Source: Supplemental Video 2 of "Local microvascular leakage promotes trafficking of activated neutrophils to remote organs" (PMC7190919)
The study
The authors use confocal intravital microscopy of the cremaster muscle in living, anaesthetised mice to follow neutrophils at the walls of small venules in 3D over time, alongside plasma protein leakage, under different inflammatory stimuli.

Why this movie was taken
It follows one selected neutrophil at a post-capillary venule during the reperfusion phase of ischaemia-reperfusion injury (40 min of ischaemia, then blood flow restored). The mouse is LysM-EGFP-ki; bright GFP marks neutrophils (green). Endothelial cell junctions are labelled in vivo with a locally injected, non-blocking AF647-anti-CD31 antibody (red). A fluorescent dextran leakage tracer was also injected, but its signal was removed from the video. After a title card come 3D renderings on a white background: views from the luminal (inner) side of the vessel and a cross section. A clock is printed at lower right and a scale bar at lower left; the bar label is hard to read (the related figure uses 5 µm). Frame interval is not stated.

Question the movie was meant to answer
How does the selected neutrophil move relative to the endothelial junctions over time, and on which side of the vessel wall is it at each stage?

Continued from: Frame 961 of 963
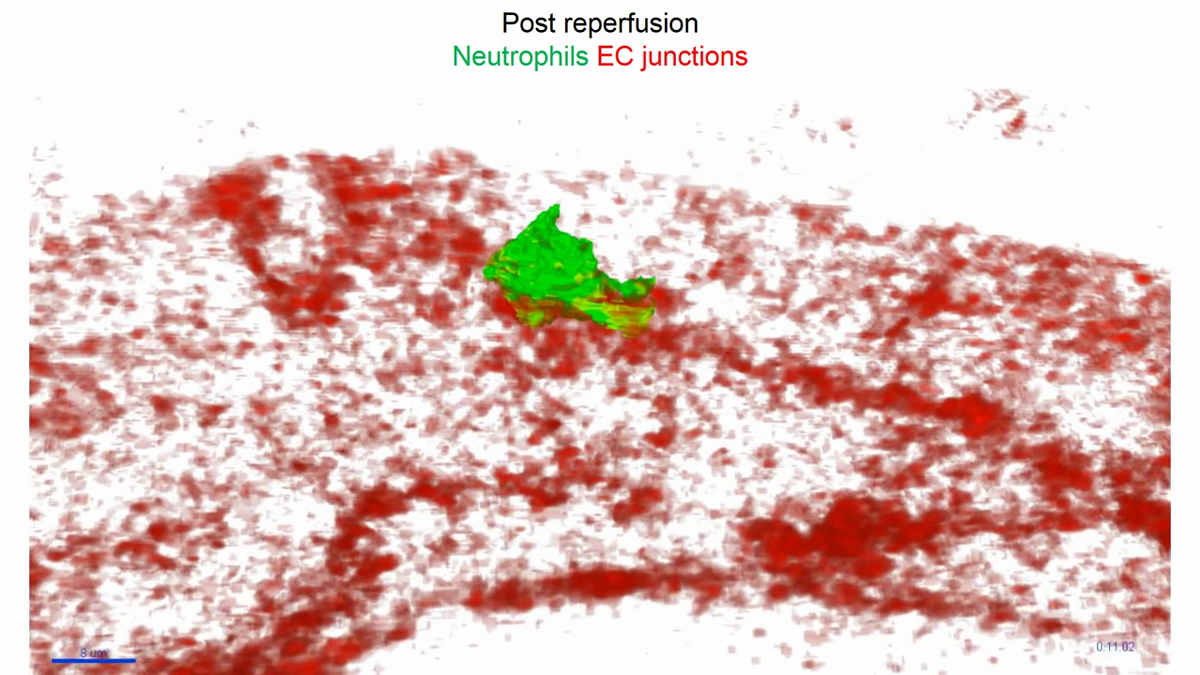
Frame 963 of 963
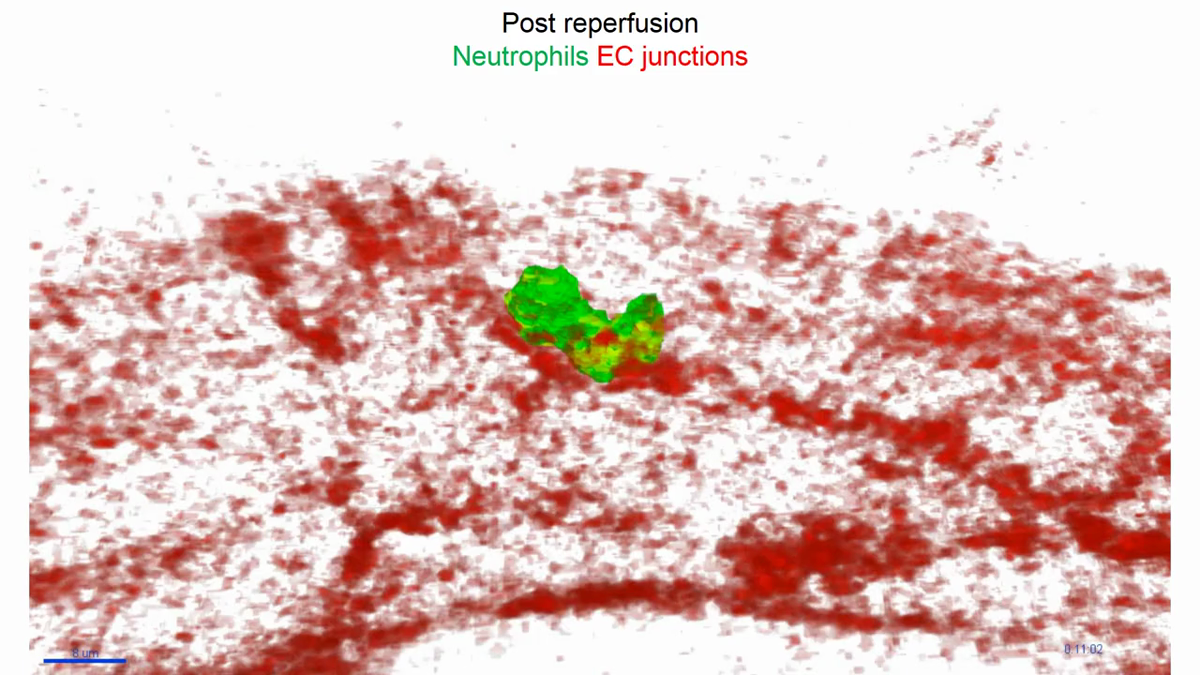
The neutrophil remodels once more at the junction. The pointed body rounds off and the thin extension becomes a blunt second lobe, giving a bent, two-lobed cell about 16 µm long. The CD31 speckle changes throughout the wall as much as it did between earlier successive volumes, so this is a new time point rather than a turn of the held one. The clock still reads 0:11:02 and seems not to have advanced; earlier volumes came about a minute apart, so roughly one minute has probably passed.

CD31 signal crosses the narrow middle and mixes over the smaller lobe, while the larger lobe stays mostly clear. About 44% of the cell now carries mixed signal, as much as just after crossing. In a luminal view, this means junctional material still overlies part of a cell lying beneath the endothelium, and there is no sign of return to the lumen, where the veil would be lost. Actin protrusion probably drives the reshaping. CD31 along the cell's lower edge looks more continuous, which might reflect junction recovery, but the cell still covers the crossing site. Largely completed outward TEM remains the best reading; rear release and pore closure are unproven.

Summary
In post-capillary venules, activated endothelium captures neutrophils, which then cross its junctions into tissue. After reperfusion, this venule, 31–36 µm wide, already held many GFP-bright neutrophils within its CD31 outline and few outside. The selected neutrophil, compact and 10–12 µm across at 0:02:01, sat at an endothelial border. In volumes about a minute apart, it lengthened (0:03:07), then became compact and round (0:04:07–0:05:08). A small lobe appeared past the junction at 0:06:06. At 0:07:01, hiding the cell exposed a CD31-poor entry pore of about 4 by 2.7 µm beneath it. By 0:08:04 the neutrophil was a dumbbell, with a CD31-veiled lobe slightly larger than the unveiled body. The luminal remnant fell to about 13–15% of the visible cell at 0:09:01 and 0:10:03 and was gone by 0:11:02. The cell was then 16–21 µm long, depending on the view, with an extension at the border. Rotation of that held volume placed it in or just beneath the wall. The last frame shows a bent, two-lobed cell with a changed CD31 pattern, so another time point, probably about a minute later, despite its unchanged clock. Actin protrusion and myosin contraction probably drove the crossing, but neither was labelled.

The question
The movie largely answers this. The neutrophil begins on the luminal side at a border, with CD31 mixed over only about 4% of it before entry (frame 481). It straddles the junction as a dumbbell around a CD31-poor gap (frame 649), and transfers its bulk into the far lobe until the remnant disappears (frame 739). CD31 then mixes over about 40% of it in luminal views but only about 14% from the opposite face (frame 833), so most of the cell lies beneath the endothelium. First lobe to loss of the remnant takes about five minutes, close to the 6 minutes reported for TNF-stimulated cremaster venules (PMC6303217). This supports one-way, luminal-to-abluminal paracellular migration, as the authors' label says. In the paper's companion reverse-TEM movie, the returning neutrophil rounds up and loses almost all its CD31 veil; here the veil still covers about 44% at the end. The near-profile views (frames 793 and 887) put the cell within the projected CD31 band and cannot resolve how far outside it lies. Full detachment and pore closure are not shown.

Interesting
1. The rear seems slower to leave than the bulk. The luminal remnant held about the same size for a minute after most of the transfer, and CD31-mixed signal persisted at the junction. Integrin release or tail contraction may limit exit; CD31 signalling itself has been reported to promote detachment of the rear of extravasating neutrophils (PMC10431918). Confidence is moderate. Timing remnant loss with β2-integrin or myosin reporters, or in neutrophils lacking CD31, would test it.

2. The neutrophil may have crossed where three endothelial cells meet, since CD31-rich segments approach it, a faint streak suggests a third border (frames 349–357), and segments converge around the exposed pore. In cultured endothelium about half of paracellular crossings use multicellular junctions (PMC4737874). Confidence is low because the label is speckled and gaps of similar size occur elsewhere. Mapping many pores with VE-cadherin and a tricellular marker such as angulin-1, against chance, would test it.

3. A small GFP-positive speck stayed beside the cell as the view turned, hid behind the body from the outer face, and merged with its edge by frame 961. It may be a last process toward the lumen or a shed fragment; its luminal position and elongation toward the cell favour the process. Confidence is low. Faster, higher-resolution imaging with a neutrophil membrane label would show whether it is connected.

